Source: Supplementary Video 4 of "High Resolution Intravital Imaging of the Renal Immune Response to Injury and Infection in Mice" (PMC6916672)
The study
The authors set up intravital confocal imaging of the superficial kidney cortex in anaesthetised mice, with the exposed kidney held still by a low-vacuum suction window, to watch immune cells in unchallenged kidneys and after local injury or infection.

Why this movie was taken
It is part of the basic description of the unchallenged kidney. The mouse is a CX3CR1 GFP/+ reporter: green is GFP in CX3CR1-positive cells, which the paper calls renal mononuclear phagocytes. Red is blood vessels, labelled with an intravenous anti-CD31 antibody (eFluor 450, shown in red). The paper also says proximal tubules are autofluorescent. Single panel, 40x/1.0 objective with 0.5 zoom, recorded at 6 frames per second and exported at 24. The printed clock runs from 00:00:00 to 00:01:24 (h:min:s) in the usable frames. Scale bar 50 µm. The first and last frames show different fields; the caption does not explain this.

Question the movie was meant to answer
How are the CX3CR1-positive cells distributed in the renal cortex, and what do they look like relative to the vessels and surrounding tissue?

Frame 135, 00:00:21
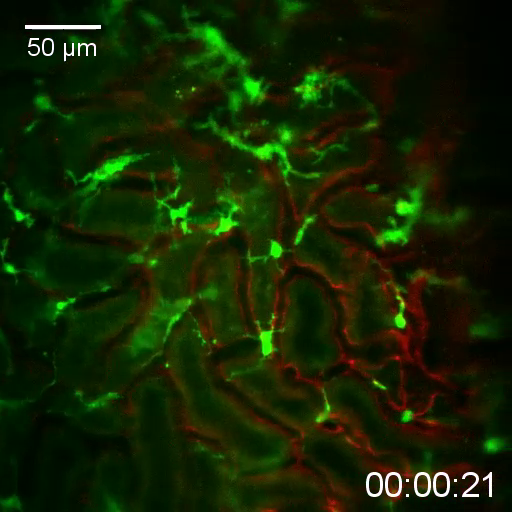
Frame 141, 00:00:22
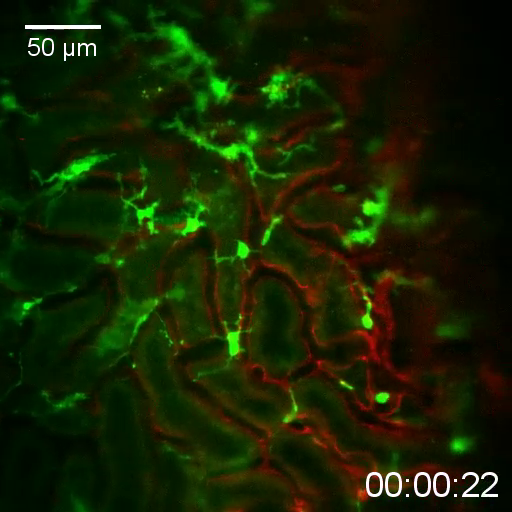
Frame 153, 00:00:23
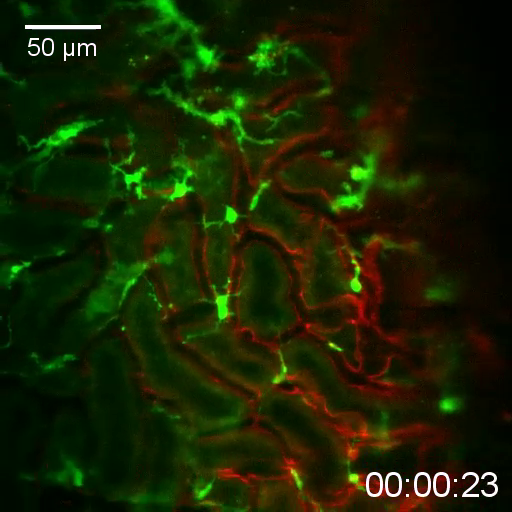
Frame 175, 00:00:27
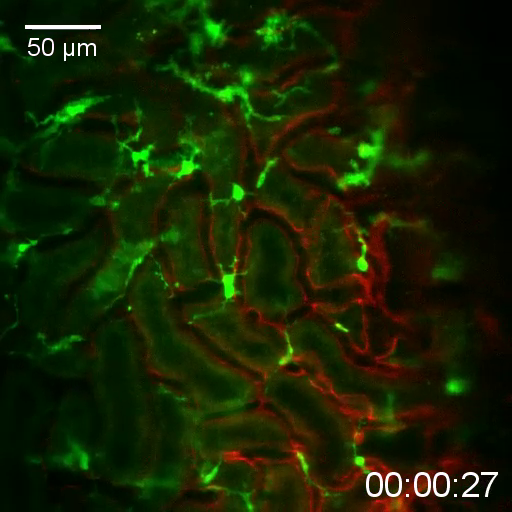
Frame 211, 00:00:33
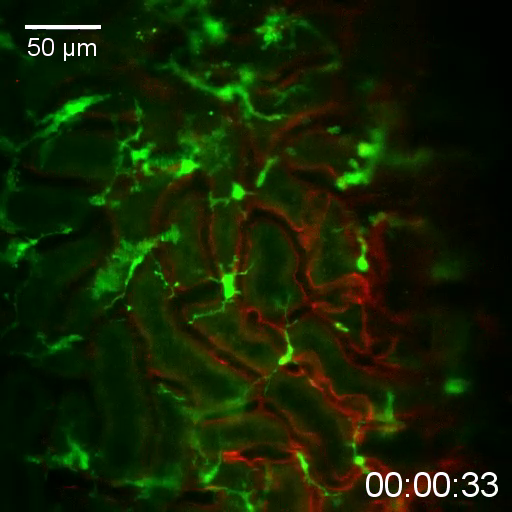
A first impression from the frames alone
Two circulating CX3CR1-positive cells, about 50 s apart, slow at the same place and leave the plane at nearly the same point. Seen: a compact GFP-positive body travels from about 19 to 22 s, fast at first (about 300 µm/s) and about 13 µm/s in the mesh. A second travels at 1:10 to 1:11, about 240 then 60 µm/s, turns at the same lower bend and disappears within a few micrometres of the first. Established: free blood carriage is hundreds of µm/s and patrolling about 10 µm/min, so both slow paces lie in between. Inference: a fixed local feature (branch geometry, a tight bend, slow confluent flow or brief rolling) probably delays monocytes there. Such a place could be where blood monocytes spend longer near residents even without inflammation. Two events are few, and the second cell's identity across frames is assumed.

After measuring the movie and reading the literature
Slow kidney capillary branch slows most cells seen
Two green immune cells really do brake sharply in the same small kidney vessel, but eight tracked blood-borne bodies without the green marker also move slowly there, so the slowing is not special to these immune cells and most likely reflects slow flow in that branch.

Two round green cells enter the kidney capillary beside an oval tubule about 50 s apart, race along it, and slow abruptly in the small vessel beyond. This is real. With the stage pan removed, cell 1 falls from 305 to about 10-40 µm/s, cell 2 from about 240 to about 70. They follow one path and are last seen 4 µm apart, which means the same exit and no more. A third green cell passes the feeding capillary but is not seen in the slow branch.

What is untested comes first. Neither plasma nor red-cell speed can be read here, so the cause of the slowing is inferred.

The movie does hold a control. The anti-CD31 stain also marks bodies in the blood without GFP. My first tracker could not see fast passages, so I repeated it with a wide speed limit: nine forward tracks, none in reversed time. One is green cell 2 itself, a positive control. The other eight of eight lack green and move at 22-95 µm/s, median 65. In the feeding capillary, three clean red steps are 263-301 µm/s. Slow travel in this branch therefore does not need CX3CR1-GFP. Which cells these are, probably leukocytes or platelets, is inferred.

Several results count against a simple story. Individual red bodies could not be followed from the fast vessel into the slow one: 21 of 39 were followed by a mesh body, no more than chance. Some single-frame events may be fast passages. Three red bodies stand nearly still near the bend for 5-6 frames, so brief wall contact is possible there.

The branch is no wider than its feeder at first and widens at the bend, which suggests that part of the flow goes elsewhere. A steeply tilted vessel fails: at constant speed cell 1 would leave focus within a frame, yet it stays bright over frames 129-142. A dive may explain the final exit.

The paper uses this movie for resident cells. Figure 3 catches cell 2 inside the capillary without comment; Figure 4 and Video 5 have no time axis. The nearest work tracks single cells in the same vessel type at video rate; patrolling monocytes there crawl at 10-16 µm/min, a different behaviour. None of four other movies opened can test this.

Verdict: a sound observation in one vessel of one movie. A local feature slowing passing bodies survives; the emphasis on monocytes does not.

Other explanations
BRIEF WALL CONTACT OR ROLLING, NOT GFP-SPECIFIC. For: three red bodies nearly stop near the bend for 5-6 frames; cell 1 at 10-20 µm/s. Against: 6 of 8 red tracks and cell 2 move at 60-95 µm/s, and braking starts at the node, before the bend. Needs local plasma speed or selectin/integrin block; neither exists here. 13% as main cause.
MONOCYTE-SPECIFIC OR CX3CR1-DEPENDENT DELAY. Against: 8 GFP-negative tracks overlap both GFP cells in speed. n = 2 GFP cells. 3%.
STEEP VESSEL WITH CONSTANT 3D SPEED. For: cell 2 dims at the bend; both cells vanish within one frame. Against: at 300 µm/s a cell would shift about 47 µm per frame, nearly all in depth, yet cell 1 stays bright over frames 129-142. No z-stack of this field could be matched. It may explain the exit. 3%.
NARROW BEND. Against: lumen is widest there. 2%.
STAGE MOTION OR DISPLAY. Against: cell 2 and all red tracks lie in the stationary stretch. 1%.
SUCTION LOWERING LOCAL FLOW is compatible with the main explanation and untestable here.

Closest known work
NEAREST: PMC12128961 (2025; passages opened): single erythrocytes and neutrophils tracked at video rate in mouse peritubular capillaries, with velocity and transit time. Same vessels and kind of measurement; no repeatedly slow branch in the passages read. Left as new: only one example of a renal branch where GFP-positive and GFP-negative bodies both move slowly.
PMC3898614 (Carlin 2013; passages opened): crawling CX3CR1-high monocytes in kidney cortex capillaries, 10-16 µm/min, dwell about 9 min. Same reporter and vessels; a different, adherent behaviour.
PMC6750893 (2019; passages opened): capillary speeds in mouse brain are very heterogeneous; daughters of diverging branches tend to have similar speeds, so unequal sharing here is my inference.
PMC12064663 (2025; passages opened): leukocytes in kidney microvessels by staining; no transit speeds in the passages read.

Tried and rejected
Texture correlation for red-cell flow locked at zero lag. The first red linker could not see speeds above 96 µm/s and gave too low a median; replaced. Two-frame tracks were rejected because reversed time also yields 7-8 of them with wide gates. Following individual red bodies from upstream into the mesh failed: no association above base rate. Upstream red steps in frames 362-366 and 403-413, or ending at the window edge, were not used. Video 5 was tried for 3D branch geometry but its field could not be matched. Uncorrected cell 1 steps were recomputed.

